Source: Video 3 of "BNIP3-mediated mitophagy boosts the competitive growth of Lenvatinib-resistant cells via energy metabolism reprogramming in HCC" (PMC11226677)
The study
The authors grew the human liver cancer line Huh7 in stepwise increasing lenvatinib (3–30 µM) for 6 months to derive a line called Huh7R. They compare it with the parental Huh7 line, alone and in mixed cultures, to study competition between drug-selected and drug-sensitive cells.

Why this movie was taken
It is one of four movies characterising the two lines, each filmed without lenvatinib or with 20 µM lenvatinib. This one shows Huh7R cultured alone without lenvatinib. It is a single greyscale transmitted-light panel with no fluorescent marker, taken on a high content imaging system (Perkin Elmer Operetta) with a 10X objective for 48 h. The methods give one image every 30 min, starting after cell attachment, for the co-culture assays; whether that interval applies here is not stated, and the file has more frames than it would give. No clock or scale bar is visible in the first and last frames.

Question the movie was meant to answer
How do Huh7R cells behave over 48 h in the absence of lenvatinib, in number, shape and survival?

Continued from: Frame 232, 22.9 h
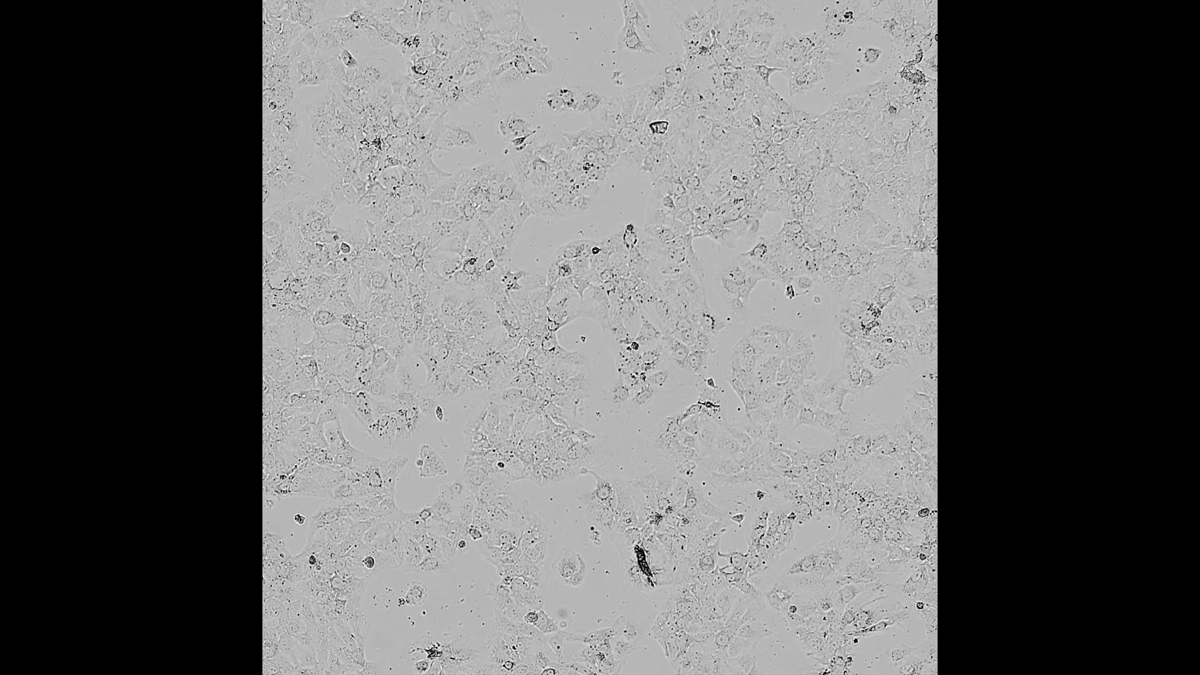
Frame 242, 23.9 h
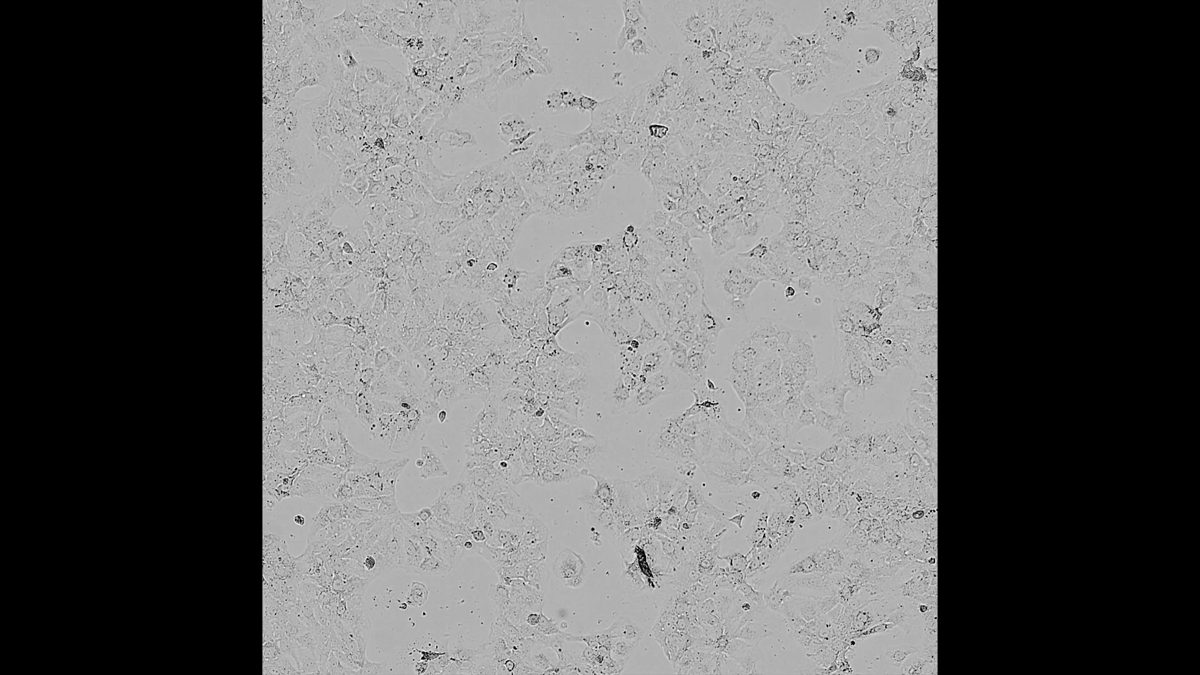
Huh7R cells without lenvatinib change individually, while the sheets hold their extent: over two image updates the main gaps stay open, including the one around the isolated triangular cell on the left.

The isolated upper-right cell that contracted by 22.9 h is round again with visible internal detail by 23.4 h. Its shrinkage was therefore reversible, and the earlier suggestion of death is weakened; cortical contraction or failed spreading fits better. At the top centre, a spindle cell becomes compact by 23.4 h and two adjoining bodies lie there by 23.9 h, which suggests division, though cleavage is not resolved.

Toward the lower left, a dark round cell that had held its place is gone by 23.9 h with no flat cell clearly replacing it, so detachment is more likely than re-spreading. In the same update, dark bodies appear on the left-hand sheets; settled dead cells or local rounding could explain them. Some turnover thus continues, but net growth cannot be judged over this short stretch.

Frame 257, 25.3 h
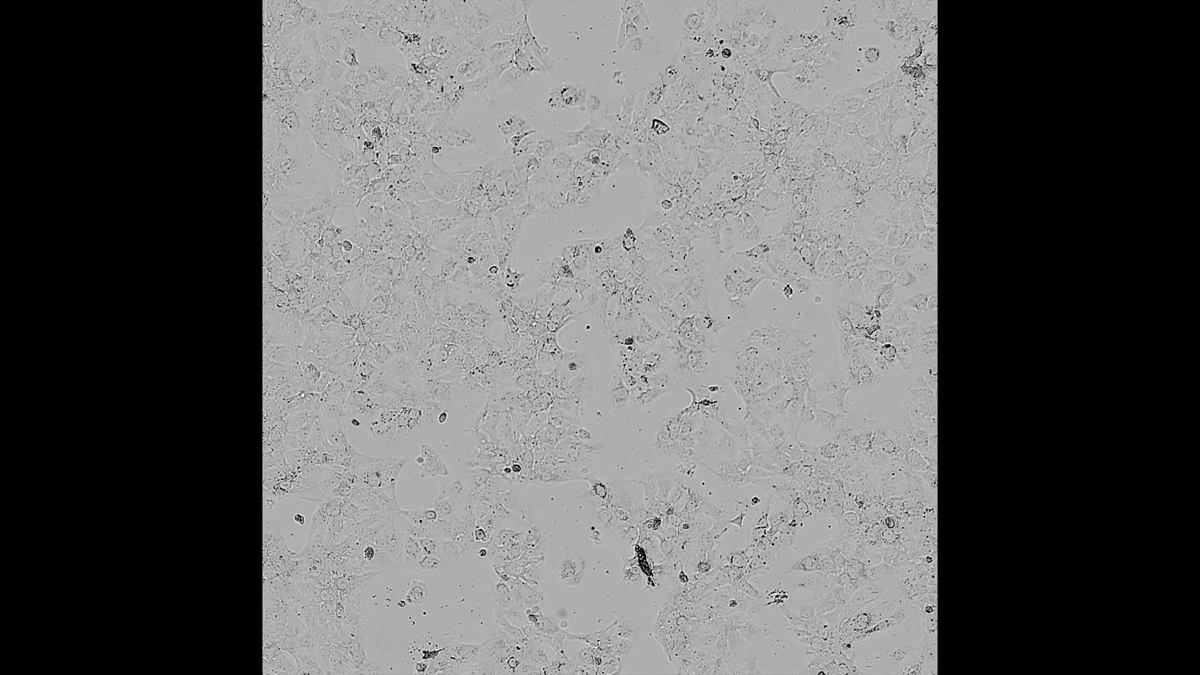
Huh7R cells continue to turn over within stable sheets without lenvatinib: three image updates bring individual shape changes, but the main gaps stay open, so net spreading is slow.

Some cells may be entering mitosis. At the right edge of the central gap, one cell is round by 24.8 h and still round at 25.3 h. Two others, in the central island and the right-hand sheet, are round with internal detail only at 25.3 h. Rising cortical tension and loss of adhesion would explain this, but none has yet divided.

Probable death products also accumulate. In the upper-right sheet, dark bodies cluster by 24.8 h, then a compact dark sphere lies among fragments, which suggests apoptosis or settled remnants. A granular cluster at lower right appears in one update with no shrinking cell before it, favouring settled debris. The isolated upper-right cell remains round, consistent with failed spreading rather than collapse.

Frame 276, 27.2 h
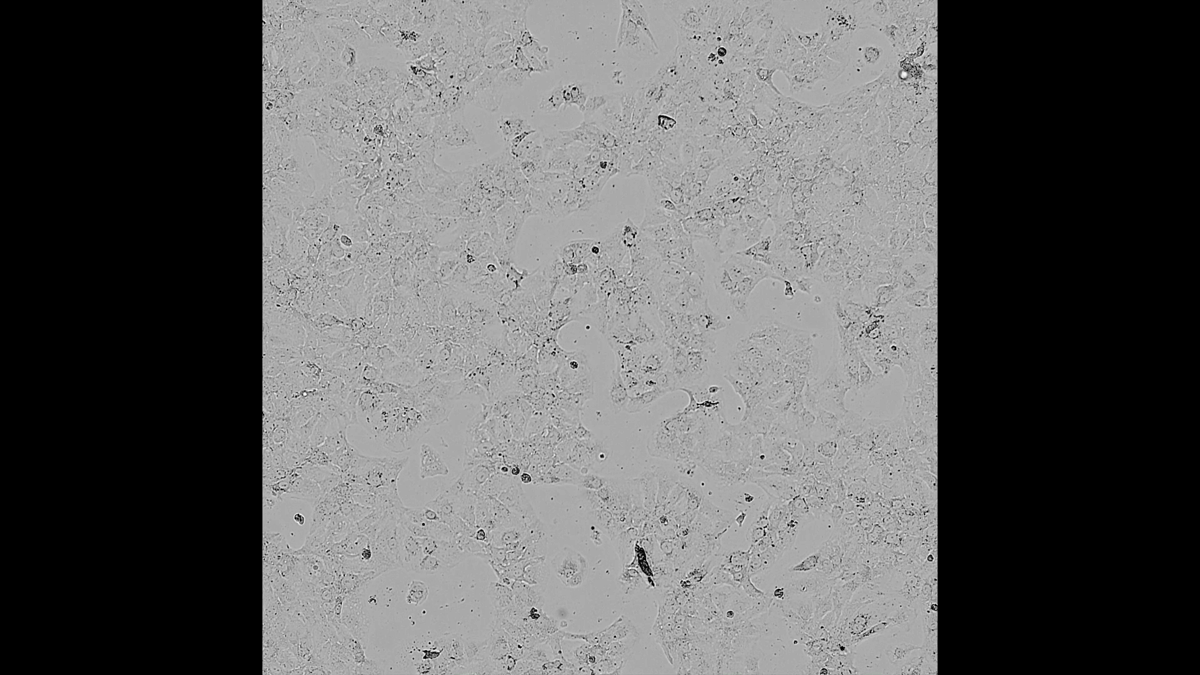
Huh7R cells mostly exchange shapes within stable sheets without lenvatinib, and several compact cells now recover. The oval cell anchoring the bridge along the lower gap flattens by 26.3 h, and the two compact cells beside the elongated debris re-spread by 27.2 h. Rapid re-adhesion after mitosis would explain these recoveries, as would temporary actomyosin contraction; cleavage is not resolved. In the small isolated group at the upper centre, a granular cell contracts to one dark, spiky body by 25.8–26.3 h; by 26.9 h it is broader but split into separate dark parts, so either re-spreading or early breakup is possible.

Of the candidates for mitosis at 25.3 h, the one in the right-hand sheet is no longer round by 25.8 h, as after mitosis, and the one beside the central gap is no longer round by 27.2 h. The one in the central island stays compact and shifts by more than its own diameter between updates, so it is probably a loosely held or dead cell. Along the bridge, an elongated cell next to two persistent dark spheres rounds up by 26.9 h, its fate still open.

Two dark bodies near the left-hand granular cell disappear, probably detaching. The main gaps persist, so visible turnover exceeds net spreading.

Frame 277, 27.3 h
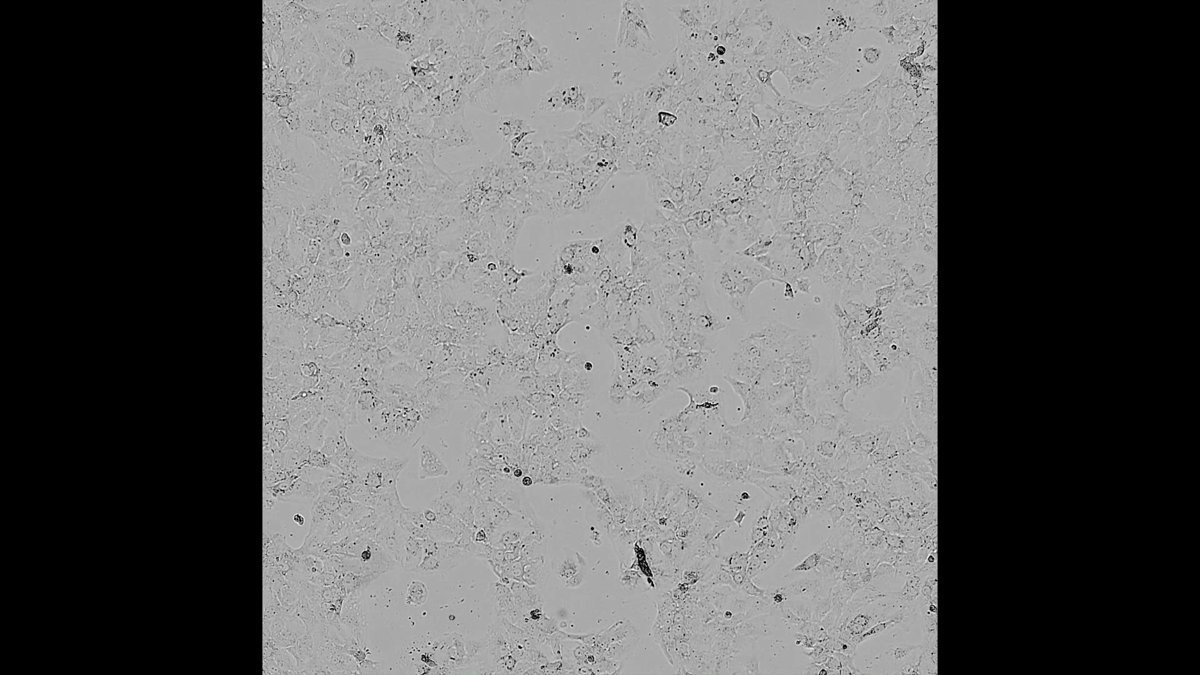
Huh7R cells in the central region without lenvatinib show probable death over this single image update, while the sheets hold their extent. In the small isolated group at the upper centre, the cell that had contracted and split into dark parts is replaced by a cluster of small dark spherules. This pattern fits apoptosis, in which caspases drive membrane blebbing and break the cell into bodies, though no death marker confirms it. In the island below the central gap, two touching round bodies give way to one dark, spiky, granular mass. Collapse of one and loss or flattening of the other would explain this, so here too a close pair was not reliable evidence of successful division.

The dark sphere at the edge of the smaller gap, which had already been shifting between updates, now lies farther out over bare substrate at unchanged size, so drift of a weakly attached or dead cell is likelier than crawling. The cell that rounded on the lower bridge stays compact and undivided.

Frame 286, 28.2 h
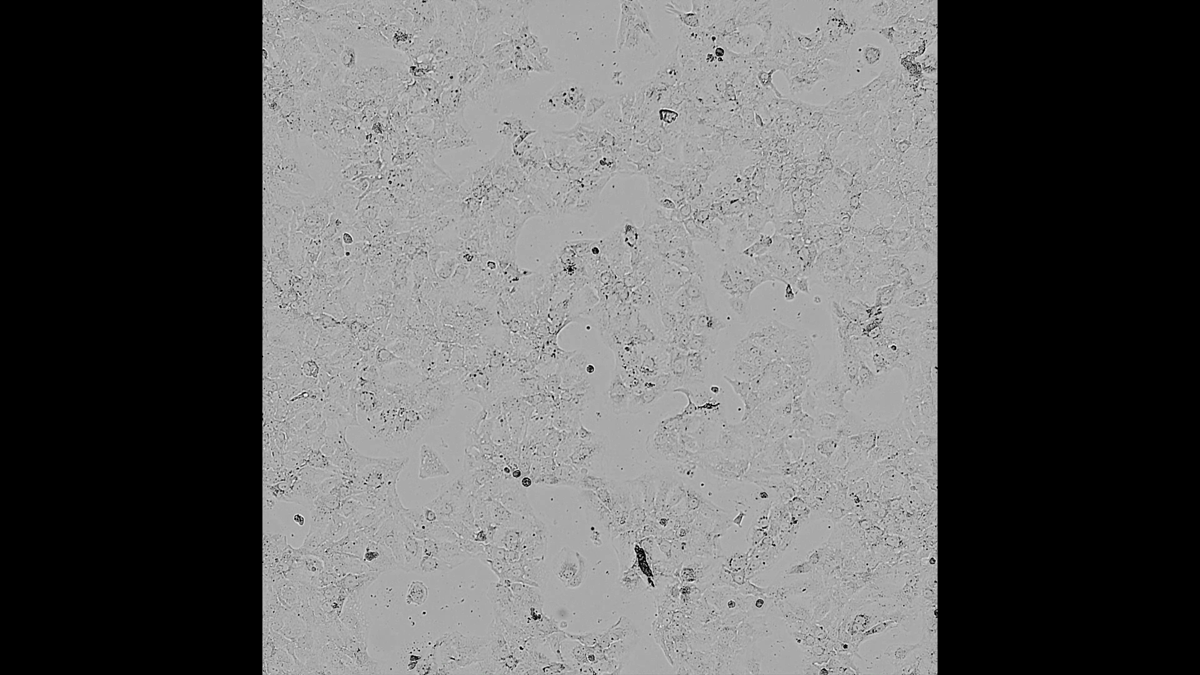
Huh7R cells without lenvatinib gain little ground in this single image update, but loosely held cells shift while others re-spread. Toward the lower right, a dark sphere in the narrow gap now lies beside the facing sheet, and a compact cell that had sat at the tip of a neighbour's process appears as a sphere closer to another round cell. These bodies show no leading protrusion and move in opposite directions, so weak anchorage, with local drift or tugging by neighbours, is likelier than crawling. They may be dead or dying.

Attached cells nearby behave differently. The dense spindle cell in the adjacent clearing becomes paler and flatter, and the granular cell isolated in the lower gap shows a broad, crescent-shaped margin, as expected from actin-driven lamellar extension. At lower left, a dark round body on the sheet gives way to a more irregular, granular one, which could be early re-spreading or collapse.

The round cell on the lower bridge remains undivided, and no cleavage is resolved.

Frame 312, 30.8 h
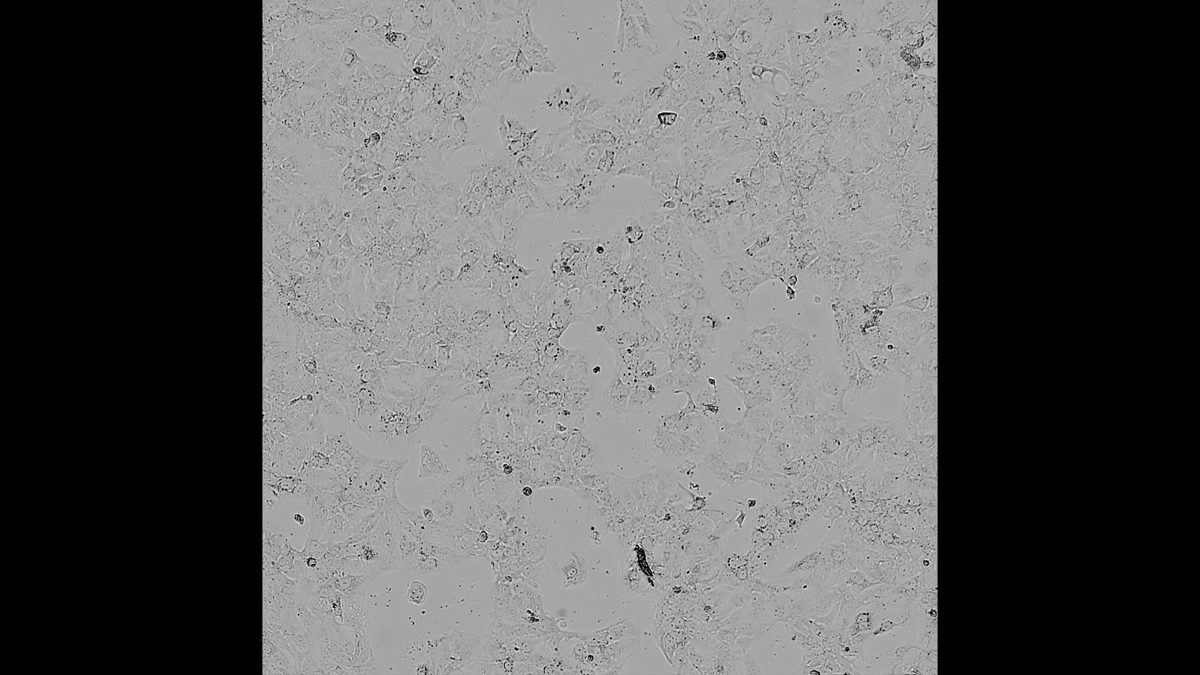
Huh7R cells without lenvatinib spread slightly into their remaining gaps, with bare substrate falling from about 12% to 11% of the field, while individual cells stay rounded or change shape within the sheets. Two round cells at lower right give way to flat cells by 29.5 h, probably by re-spreading after mitosis, though neither visibly cleaves and detachment is possible. The lower-left body left undecided at 28.2 h also looks flatter, favouring recovery over collapse. By contrast, the compact cell at the sheet edge left of the lower gap keeps a dark core throughout and never clearly re-spreads; its outline only fluctuates, so a recovery cannot be claimed.

Above the elongated debris, another cell pulls in by 29.9 h and keeps its long arms, which probably remain anchored at old adhesions. Its fate is open. The round cell on the lower bridge has stayed undivided for about four hours, making normal mitosis less likely; one of its two dark neighbours is no longer distinct.

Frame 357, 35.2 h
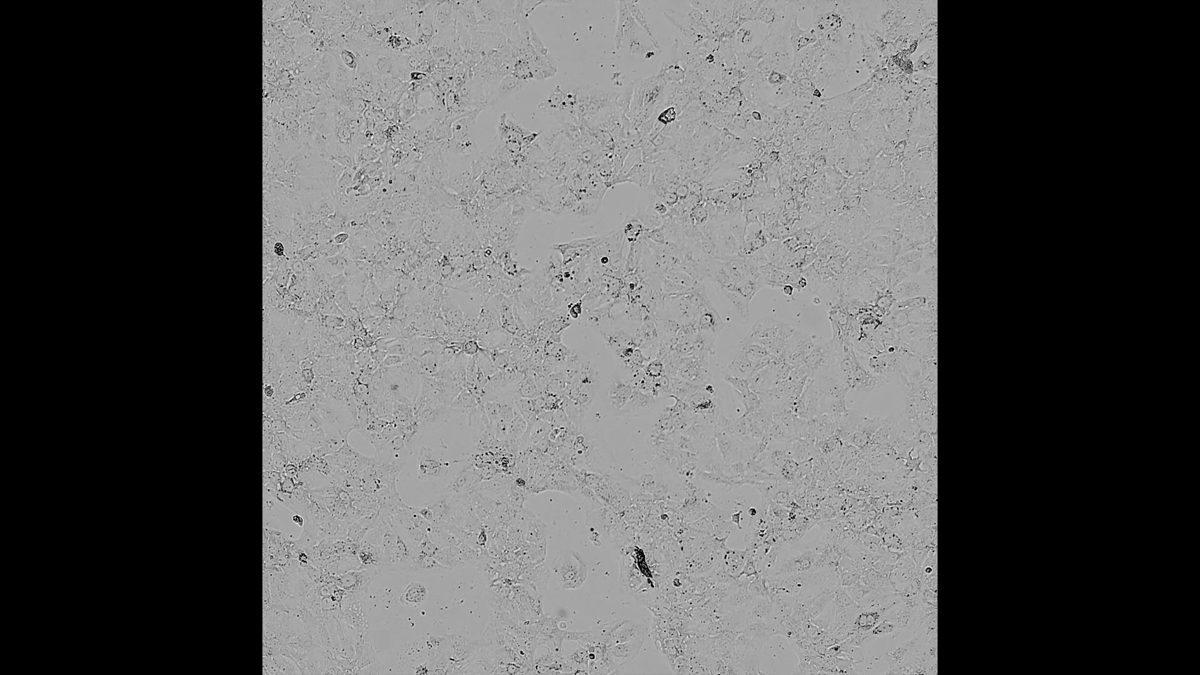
Huh7R cells without lenvatinib slowly close their gaps while some cells break up. Bare substrate falls from about 11% to 9% of the field; the central gap loses about a fifth of its area and the gap around the isolated triangular cell about 30%.

Above the arched lower gap, a cell or cells darken by 32.3 h, form a dark, two-part mass by 33.7 h and then scattered dark granules, which fits apoptosis better than division. As this mass shrinks at 34.4 h, a dark sphere trailing a beaded thread appears beside the triangular cell; half an hour later it lies on the cell's far side, and by 35.2 h it is gone. The triangular cell stays flat throughout, so the sphere is probably a body shed by the dying cell and drifting past, rather than a mitotic or rounding cell.

The long-armed cell above the elongated debris stays compact until about 34.2 h and then gives way to flat cells, so late re-spreading or detachment is possible. The sphere in the narrow gap disappears, probably detaching. A spiky cell at that gap's tip contracts by 33.7 h and stays compact. Others round with internal detail by 35.2 h, possibly entering mitosis.

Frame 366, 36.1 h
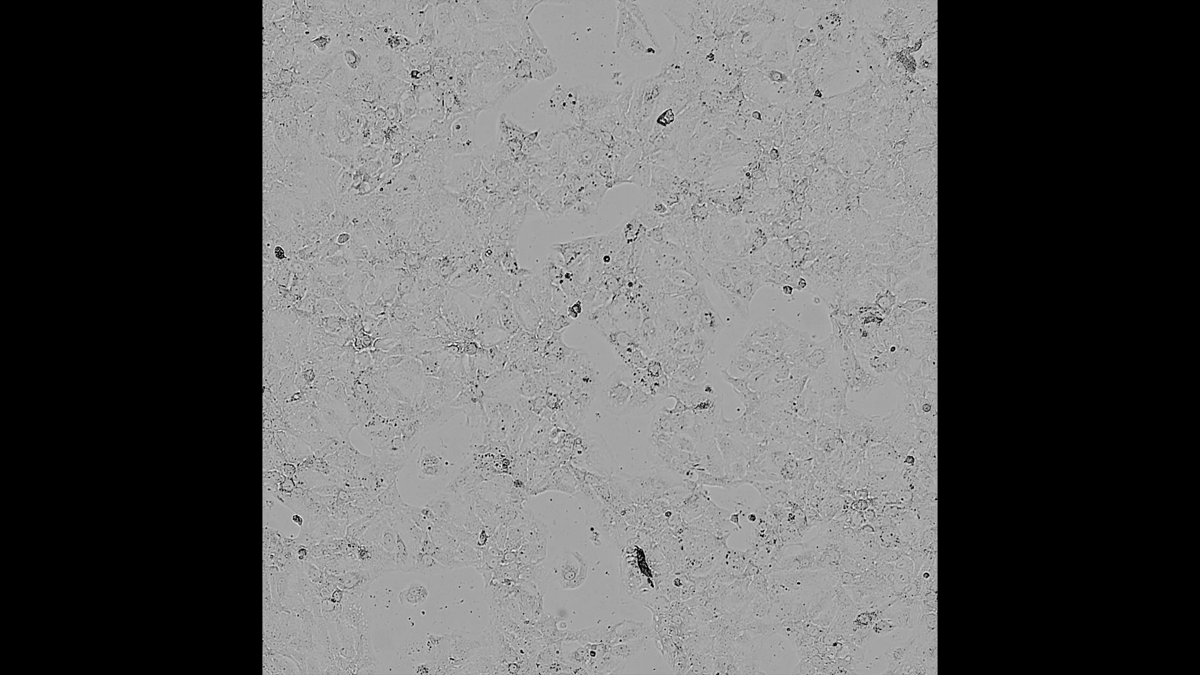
Huh7R cells without lenvatinib show another round of contraction in this single image update, while the sheets keep their main gaps. In the lower-right sheet, a cell draws into a star with a rounded centre and radiating arms, and a similar star forms in the left-hand sheet. Actomyosin tension pulling the body inward while old adhesions hold the arms would explain this, as in early mitotic rounding, but earlier spiky cells recovered without visible cleavage, so fate is open. Near the right edge, a spiky cell becomes a compact dark body, and a round cell with internal detail appears above it.

On the left, the isolated cell that the tethered sphere drifted past remains a single flat, granular cell. It shows neither rounding nor division, which fits the view that the sphere was a separate body.

The compact cell at the narrow gap's tip stays undivided, making normal division less likely.

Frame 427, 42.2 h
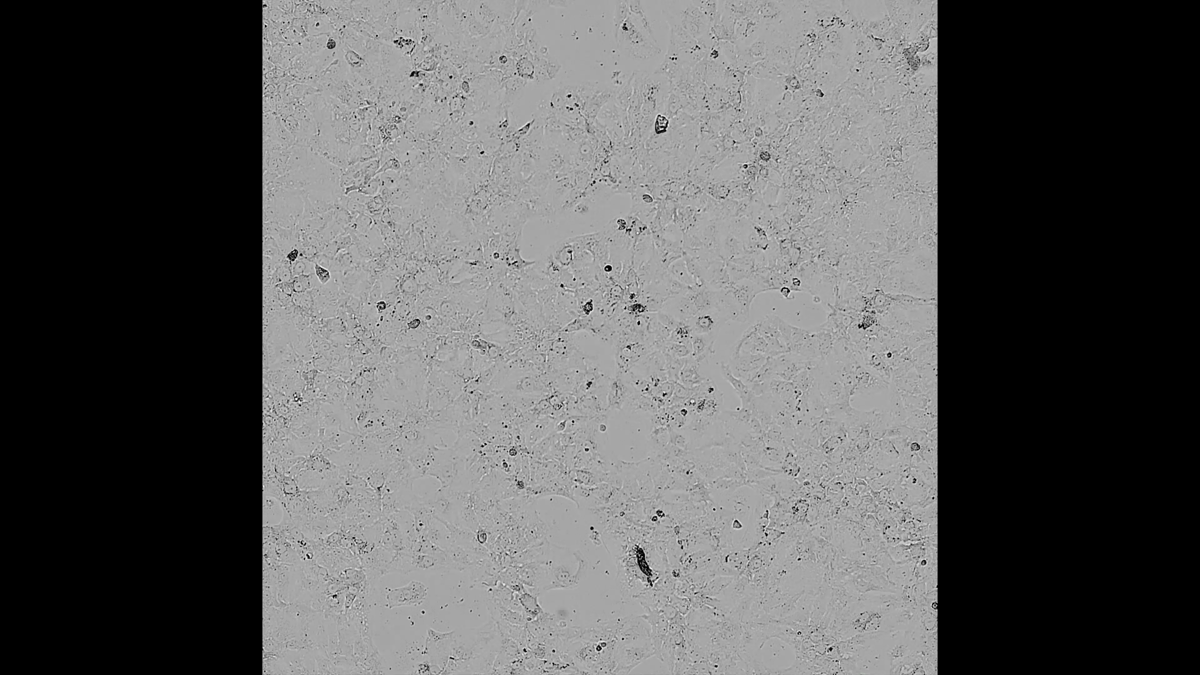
Huh7R cells without lenvatinib continue their gradual gap closure over these six hours, with bare substrate falling from about 9% to 6% of the field while turnover continues. The smaller left-hand gap around the isolated granular cell shrinks to a remnant and that cell is no longer distinct, probably absorbed as neighbours spread and formed junctions; the larger gaps narrow but persist. In the lower-left clearing, a disc-like cell becomes broad and angular, consistent with new lamellar protrusions and adhesions. The stars seen at 36.1 h are no longer distinct, which favours temporary contraction over death.

Other cells stay compact. In the upper-left sheet, a spiky cell rounds by 37.1 h and remains an undivided dark body at 42.2 h, too long for ordinary mitosis. On the upper rim of the central island, two granular bodies lie together from 37.1 h without flattening. Below them, a pale, rounded cell is replaced by a dark, irregular mass by 40.2 h that does not recover. Death would explain these, but no marker confirms it. Expansion thus continues alongside loss, with no clear survival collapse.

